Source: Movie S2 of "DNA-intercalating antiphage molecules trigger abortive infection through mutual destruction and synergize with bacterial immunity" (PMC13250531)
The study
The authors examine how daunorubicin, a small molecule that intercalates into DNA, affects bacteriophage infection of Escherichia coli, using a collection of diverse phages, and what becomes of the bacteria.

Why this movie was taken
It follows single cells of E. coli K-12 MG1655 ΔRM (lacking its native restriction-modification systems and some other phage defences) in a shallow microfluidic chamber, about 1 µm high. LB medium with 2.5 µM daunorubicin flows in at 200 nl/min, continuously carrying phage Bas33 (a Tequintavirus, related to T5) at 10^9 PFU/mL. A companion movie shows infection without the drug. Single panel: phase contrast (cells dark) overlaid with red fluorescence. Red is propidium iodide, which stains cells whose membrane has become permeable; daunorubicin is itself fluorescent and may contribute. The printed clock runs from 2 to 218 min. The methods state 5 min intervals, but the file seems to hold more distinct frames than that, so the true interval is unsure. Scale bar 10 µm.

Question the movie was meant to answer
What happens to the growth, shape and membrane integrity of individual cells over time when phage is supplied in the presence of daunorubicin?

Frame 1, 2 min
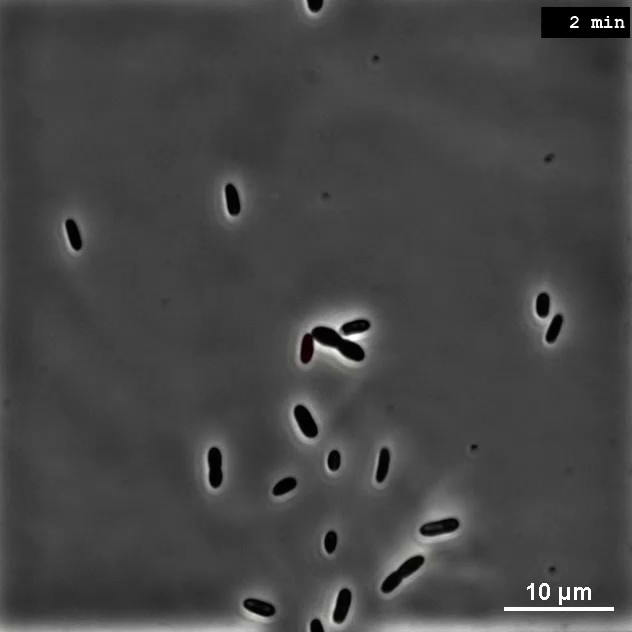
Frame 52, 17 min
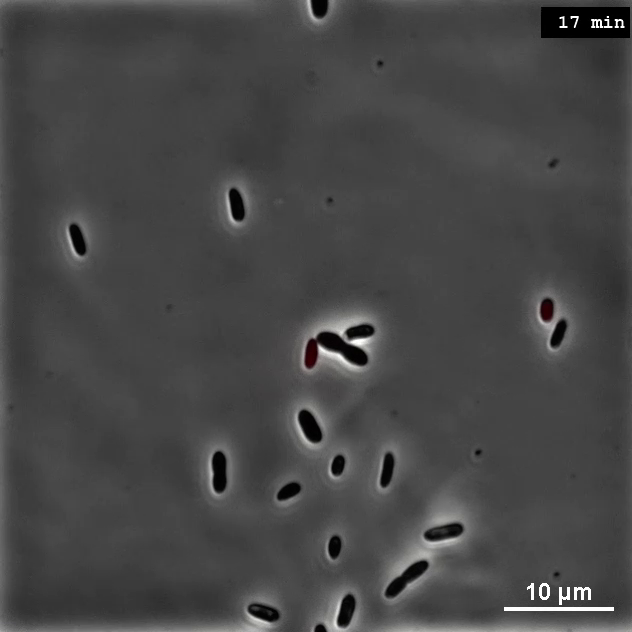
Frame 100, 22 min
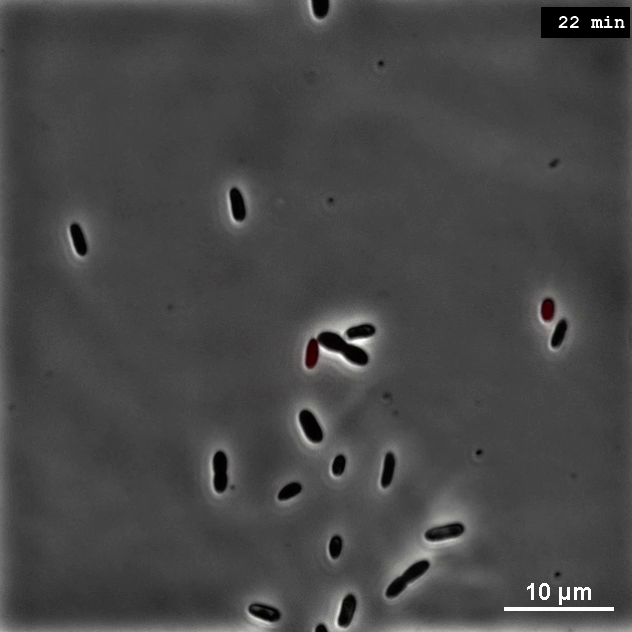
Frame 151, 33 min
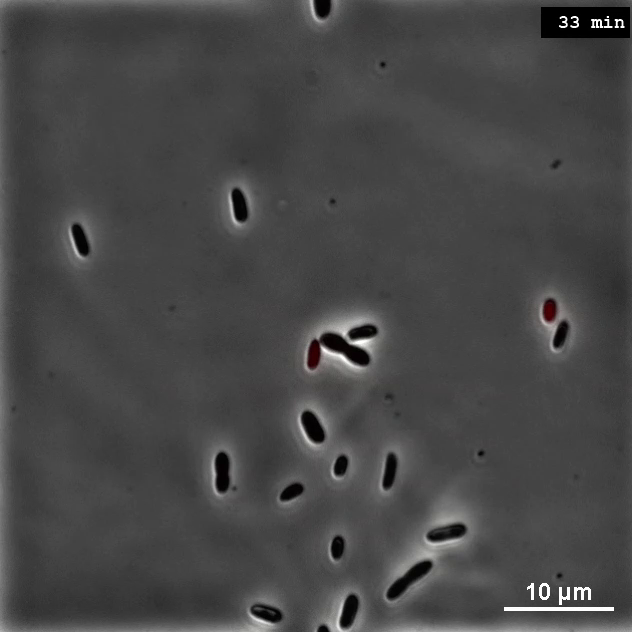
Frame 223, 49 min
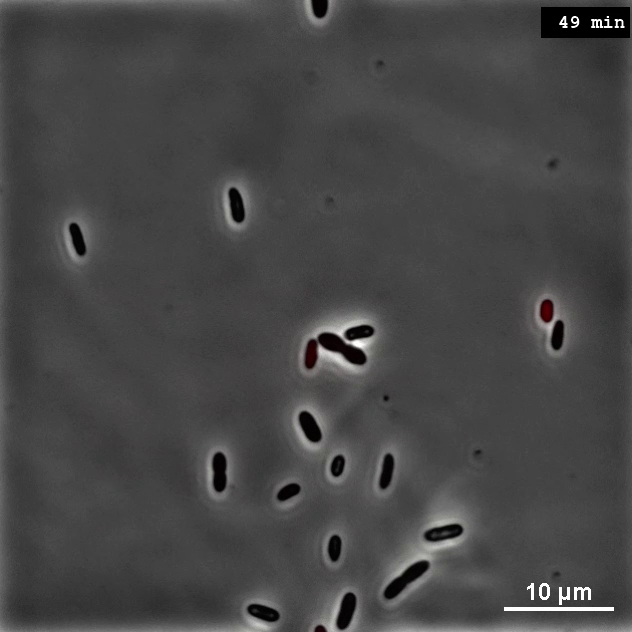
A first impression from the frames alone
Cells with pale interiors at the start leak last or never, while dense, wide or constricted cells tend to leak earlier. Seen: the wide pair, lower-right constricted cell, left constricted cell and wide rod below the cluster, all dense at the start, stain between roughly 49 and 104 min. The initially pale unconstricted lower-right, bottom-left and upper-right cluster rods stain clearly only after about 143-178 min, and the pale oval cell shows no clear stain. The two earliest stained cells are small exceptions, and the two narrow left-hand and upper-centre rods were dense yet stained late. Inference: initial physiological state may set the time of barrier loss, with less active cells adsorbing, expressing or being harmed by phage, or accumulating drug, more slowly. The link could apply to either agent.

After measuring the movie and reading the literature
Pale E. coli cells darken, then leak late
In one movie of bacteria given a drug and a virus together, the three cells that clearly began with pale interiors were the last of 13 to become leaky, and each first turned dark and lengthened slightly, which may mean they were slow to wake from starvation, although four other cells never became leaky at all.

The deciding tests cannot be run from this paper's movies: drug alone, phage alone, inocula of known age, and more fields. What follows is an ordering in one field, resting on three cells.

Bacteria leaving an old culture do not all wake together, and that spread may help decide when each loses its barrier. I followed 17 cells away from the frame edge through about 43 exposures five minutes apart. Three rods are clearly pale inside at the start. They are the last three of the 13 cells that stain, at 148, 153 and 168 min against 5-133 min for the other ten (p=0.0035; p=0.012 among the nine narrow unconstricted stainers). Against this, four of 17 cells never stain, none of them clearly pale at the start, and over all 17 the difference is weak (p=0.14). By half-maximum, two dense rods are as late as the earliest pale cell, and another measure of paleness removes the correlation. Constricted and wide cells do tend to stain earlier (p about 0.03).

The first reader needs correcting on two points. The pale oval is barely pale until a focus change near 40 min. The left and upper-centre rods do not stain late; they do not clearly stain, and the upper-centre cell grows and divides.

The pale cells do not stay pale. They darken at 56, 71 and 82 min, lengthen by 6-15%, stop, and stain strongly 76-97 min after darkening. Most dense stained cells measured only shorten. That fits waking first and leaking later. It is not clean: the darkening order is not the staining order, one pale rod is faintly red before it darkens, the pale oval lengthens about 14% while still pale, and a mildly pale small cell darkened, more than doubled and burst unstained. My earlier use of area swelling failed, since non-pale cells swell similarly by that measure.

The nearest known result is PMC8858994: bright foci mark E. coli that regrow late and vanish as growth restarts. Phages can wait inside dormant hosts (PMC10761892, PMC5014867), and a membrane-active peptide is slower on non-growing cells (PMC11774018). What is left as new is only the pairing with late staining under phage plus daunorubicin.

The source paper plots the per-cell spread of staining (Fig. 2D; SI Fig. S2E), which differs greatly between replicates, but I found no link there to starting appearance. The phage-only movie has no clearly pale cells. Delayed waking is my leading account at about 45%, chance grouping next at 30%; whether phage, drug or dye entry is delayed is unknown.

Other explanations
1. Chance plus grouping after the fact. For: three cells, p=0.14 over all 17, correlation lost with another paleness measure. Against: p=0.0035 among stainers, 0.012 among narrow ones. About 30%.
2. Size, width or division stage sets phage or drug dose; paleness incidental. For: constricted and wide cells stain earlier (p~0.03). Against: LR pale matches left constricted in length and width (41 and 42 px; 12 px) yet stains ~50 min later; pale remain last among narrow stainers. About 12% for the pale three; plausible for the early end.
3. Random phage arrival. For: one cell grows and divides to the end; S1 lysis is also spread widely. Against: does not favour pale cells. Included as scatter; about 5% alone.
4. Slower entry of drug or dye into less active cells, with no role for infection timing. One red channel; inseparable. About 5%.
5. Focus or display artefact. For: focus changes at ~40 min and alters apparent paleness. Against: the three cells darken at three different times while the oval stays pale; order holds over three red thresholds. About 3%.
The two first-stained cells reach low red (46-69) and fade, unlike the rest (93-126): perhaps damaged beforehand (inference).

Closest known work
Nearest: PMC8858994 (passages opened). Starved E. coli with phase-bright foci regrow late; foci vanish as growth restarts; first image predicts fate. Same: bright interior, loss, delay. Differs: mostly polar foci; no phage, drug or leakage. Left as new: only that the same kind of cell is late to stain under phage plus daunorubicin, 3 cells.
PMC10761892 (passages opened): most tested phages adsorb to deep-dormant hosts and pause until resuscitation; bulk, no intercalator.
PMC5014867 (passages opened): T4 hibernation in stationary E. coli, resumed on feeding; bulk.
PMC11774018 (passages opened): LL37 acts faster on large dividing cells, slower on non-growing ones; peptide, not phage.
PMC4822139, PMC13483400 (abstracts only): uneven growth resumption; host physiology and lysis timing.
PMC13250531 (source, passages opened): PI spread per cell, no cell-state analysis.

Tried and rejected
Earlier draft used area swelling of 13-27% as evidence of waking; rejected, because non-pale cells such as left rod and LR constricted reach 1.13-1.15 by the same measure. Replaced by length at three thresholds, which gives 6-15%. Also rejected: a fixed waking-to-leak delay (order not preserved); the pale oval as pale at start; left and upper-centre rods as 'stained late' (they do not clearly stain); left rod as non-growing (it lengthens ~10%); x and y position as predictors (no relation). The plot in a check failed on the merged wide-pair mask; its area was not used.

